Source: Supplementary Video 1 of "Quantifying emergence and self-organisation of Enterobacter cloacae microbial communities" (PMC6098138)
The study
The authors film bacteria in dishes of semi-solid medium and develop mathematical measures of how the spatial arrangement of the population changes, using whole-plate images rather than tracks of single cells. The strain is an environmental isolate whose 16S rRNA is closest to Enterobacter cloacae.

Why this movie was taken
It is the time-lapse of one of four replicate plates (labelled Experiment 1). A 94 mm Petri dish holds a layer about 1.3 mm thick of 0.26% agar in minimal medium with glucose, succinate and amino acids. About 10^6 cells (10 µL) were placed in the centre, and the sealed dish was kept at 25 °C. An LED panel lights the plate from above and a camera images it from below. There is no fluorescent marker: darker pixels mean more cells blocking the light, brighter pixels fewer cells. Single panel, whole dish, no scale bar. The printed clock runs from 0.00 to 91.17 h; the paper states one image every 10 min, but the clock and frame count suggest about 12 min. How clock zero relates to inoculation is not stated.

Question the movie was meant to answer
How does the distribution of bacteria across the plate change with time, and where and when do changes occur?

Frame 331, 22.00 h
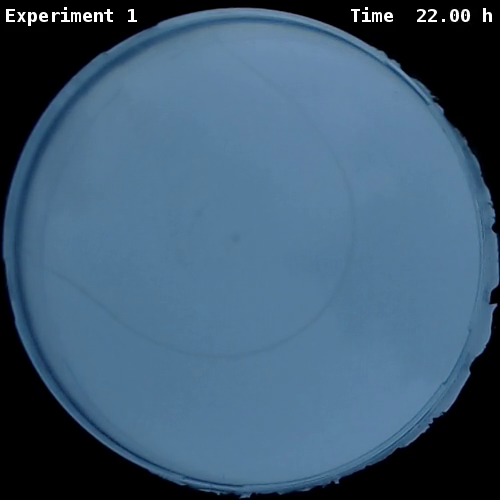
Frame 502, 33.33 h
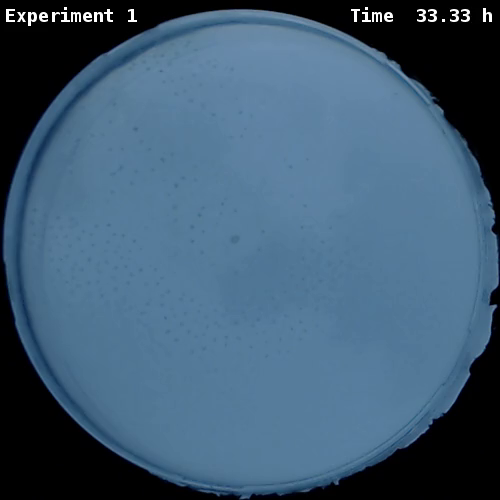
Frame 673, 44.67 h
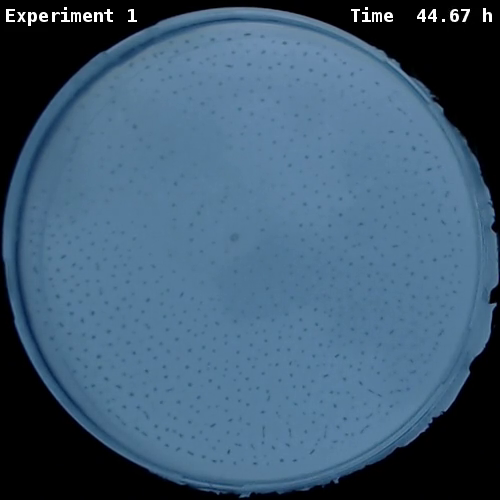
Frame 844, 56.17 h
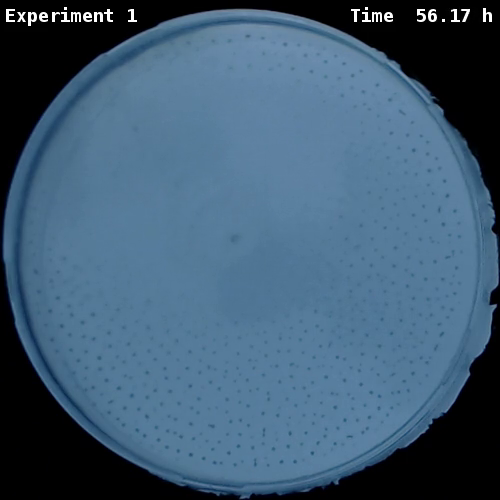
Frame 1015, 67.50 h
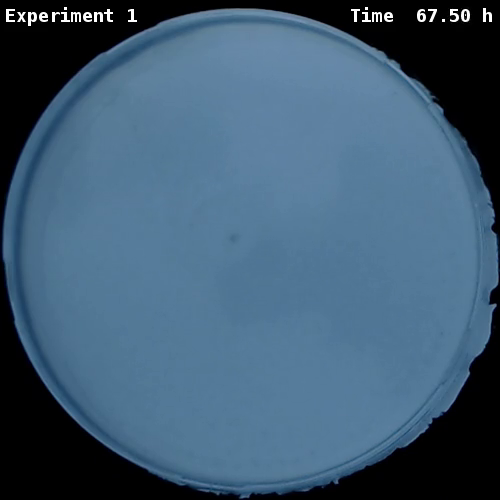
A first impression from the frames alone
The clearing edge appears to redraw the outline of the original front about 32 h later. Seen: the band outline at about 20.7-22 h runs from the near wall under the inoculum and round its far side. At about 54.5 h the boundary between cleared and still-clustered gel follows a similar lopsided path. Clusters appear in between in roughly the same order, and the measured front and clearing speeds are both near 3 mm/h. Inference: front passage starts a local clock (gather, persist, disperse), so the plate keeps a map of arrival times after the band is gone. A second travelling signal or nutrient wave with a similar speed could look the same.

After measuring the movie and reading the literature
Clumps vanish in the order bacteria first arrived
On four of four plates, bacterial clumps disappear in nearly the same lopsided order in which the first wave of bacteria arrived, about 32-35 hours after it passed; what causes the delay was not tested.

The tests that would show cause were not possible: staggered two-point inoculation, a cut in the gel, or chemical measurement. What follows is spatial order on four replicate plates, not a mechanism.

A dense band of bacteria crosses each plate; clumps form behind it and later vanish. The first reader proposed that the vanishing edge redraws the band's lopsided outline. On four of four plates it does in broad shape. Loss time follows band arrival with r=0.91-0.95, better than distance from the inoculum every time (0.60-0.83). Among clumps 20-28 mm from the inoculum, places reached early still clear early (r=0.90-0.95). Turning the arrival map half round leaves r between -0.19 and 0.36. Arrival still predicts loss after position is included, four of four. The clearing contours are rounder than the necked band.

The proposed fixed clock fares worse. Loss comes 32-35 h after the band at the median, but the wait lengthens overall with later arrival (slopes 1.20-1.43, four of four), and clearing is slower than the band (2.3-3.0 v 3.3-3.55 mm/h). This drift is what the first reader said would refute a strict timer. It is not uniform: within early or late halves, slopes exceed 1 securely in only two of four plates each. Onset waits of 11-18 h have average slopes near 1, yet early slopes are only 0.45-0.71. Longer life for later clumps is secure in two of four. Local irregularities in onset carry into loss in one of four. After position, arrival does not predict onset in Experiment 2. Thus 'gather, persist, disperse' from one local timer is not shown; loss seems tied to colonisation more than to clump formation.

A fixed gradient in the room remains a lesser rival. All plates lean alike, and another plate's map predicts loss with r=0.73-0.93. A plate's own map wins in twelve of twelve comparisons, but by only 0.01-0.02 in two. Band speed is nearly equal in all directions, which argues against a gradient acting on the band. A slower second signal from the same elongated source is not excluded.

The nearest opened paper, PMC8759663, reports evenly seeded plates of this species losing clumps after 36 h without an expanding front. That favours local age. The source paper states outward formation and later disintegration and shows a partly cleared sector (Fig 1a). Figs 1-4 and Supplementary Figs S2, S3 and S8 contain no map of loss or delay. What is left as new is the history-matching order of loss. Two classic papers were unavailable, so I score it a new case of a known kind.

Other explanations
1. Second travelling signal or nutrient/oxygen wave from the same elongated source, slower than the front: 0.25. For: smooth rounder edge, lower speed, weak link between local onset and local loss. Against: needs the same elongated source; evenly seeded plates also lose clumps with no expanding front. Not excluded. 
2. Static gradient (temperature, gel depth, light) skewing every stage: 0.1 as main cause. For: all four plates lean left/up; another plate's map gives r=0.73-0.93; in Exp 1 and 4 the swap costs only 0.01-0.02; clearing speed differs with direction (e.g. Exp 4 3.5 v 1.9 mm/h). Against: front speed near isotropic; T1 survives linear x,y terms in 4 of 4; own map best in 12 of 12. A curved gradient was not modelled. 
3. Distance from inoculum or wall alone: below 0.03. Radial-only R2 is already 0.72-0.85, rising to 0.89-0.93 with T1; ring test r 0.90-0.95. 
4. Darker clusters fade later: below 0.03; T1 effect stays after amplitude in 4 of 4. 
5. Condensation or display artefact: below 0.03; the blotches do not follow the contours and local contrast was used.

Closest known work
Nearest opened: PMC8759663, same group, E. cloacae mixed evenly into gel; aggregates peak at 22.5 h, begin to dissolve after 36 h. Same: gather, persist, dissolve. Differs: no swarm front, so no arrival order. Left as new: loss order copies a lopsided arrival order, with measured drift, on four plates. 
PMC6098138 (source, opened): outward formation and later disintegration, no loss map. 
PMC3789734 (opened by keyword): simulated ring leaves stationary spots in its wake; predicts coarsening, not an outward clearing edge. 
PMC6448878 (opened by keyword): E. cloacae-complex bands at 2-5 mm/h; bands do not break into spots. 
PMC1299514 and PMC1236173 (classic pattern papers) not available, so an earlier report of ordered dissolution cannot be excluded.

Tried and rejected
Front maps in checks had gaps, took wall arcs for fronts, or lost the contour; their correlations are discarded. A check still had a wall arc in Exp 2, removed in checks. 
Rejected after a check: (a) 'later-founded clumps live longer' as general: slope 0.14, 0.48, 0.19, 0.38 h/h, CI above zero in 2 of 4. (b) 'Onset at a constant wait': true only of the average slope; early slopes are lower. (c) Steady stretching: loss slopes after T1=22 h are 1.16, 1.36, 0.92, 0.92, CI above 1 in 2 of 4; before 22 h 1.15, 1.21, 1.13, 1.73, CI above 1 in 2 of 4. So the excess is not uniform. (d) Onset deviations carried to loss: CI above zero in 1 of 4. 
With absolute-threshold onset, the T1 coefficient after position is negative in Exp 2 (-0.62, CI -0.99 to -0.21) and nil in Exp 3 (0.07), positive in Exp 1 and 4. 
T1 covers only part of each plate: 483 of 722, 386 of 651, 468 of 652, 656 of 842 clusters; those inside the 17 h outline are left out. Low-noise onset and loss use local medians; clusters are not independent, so plates (N=4) are the replicates.

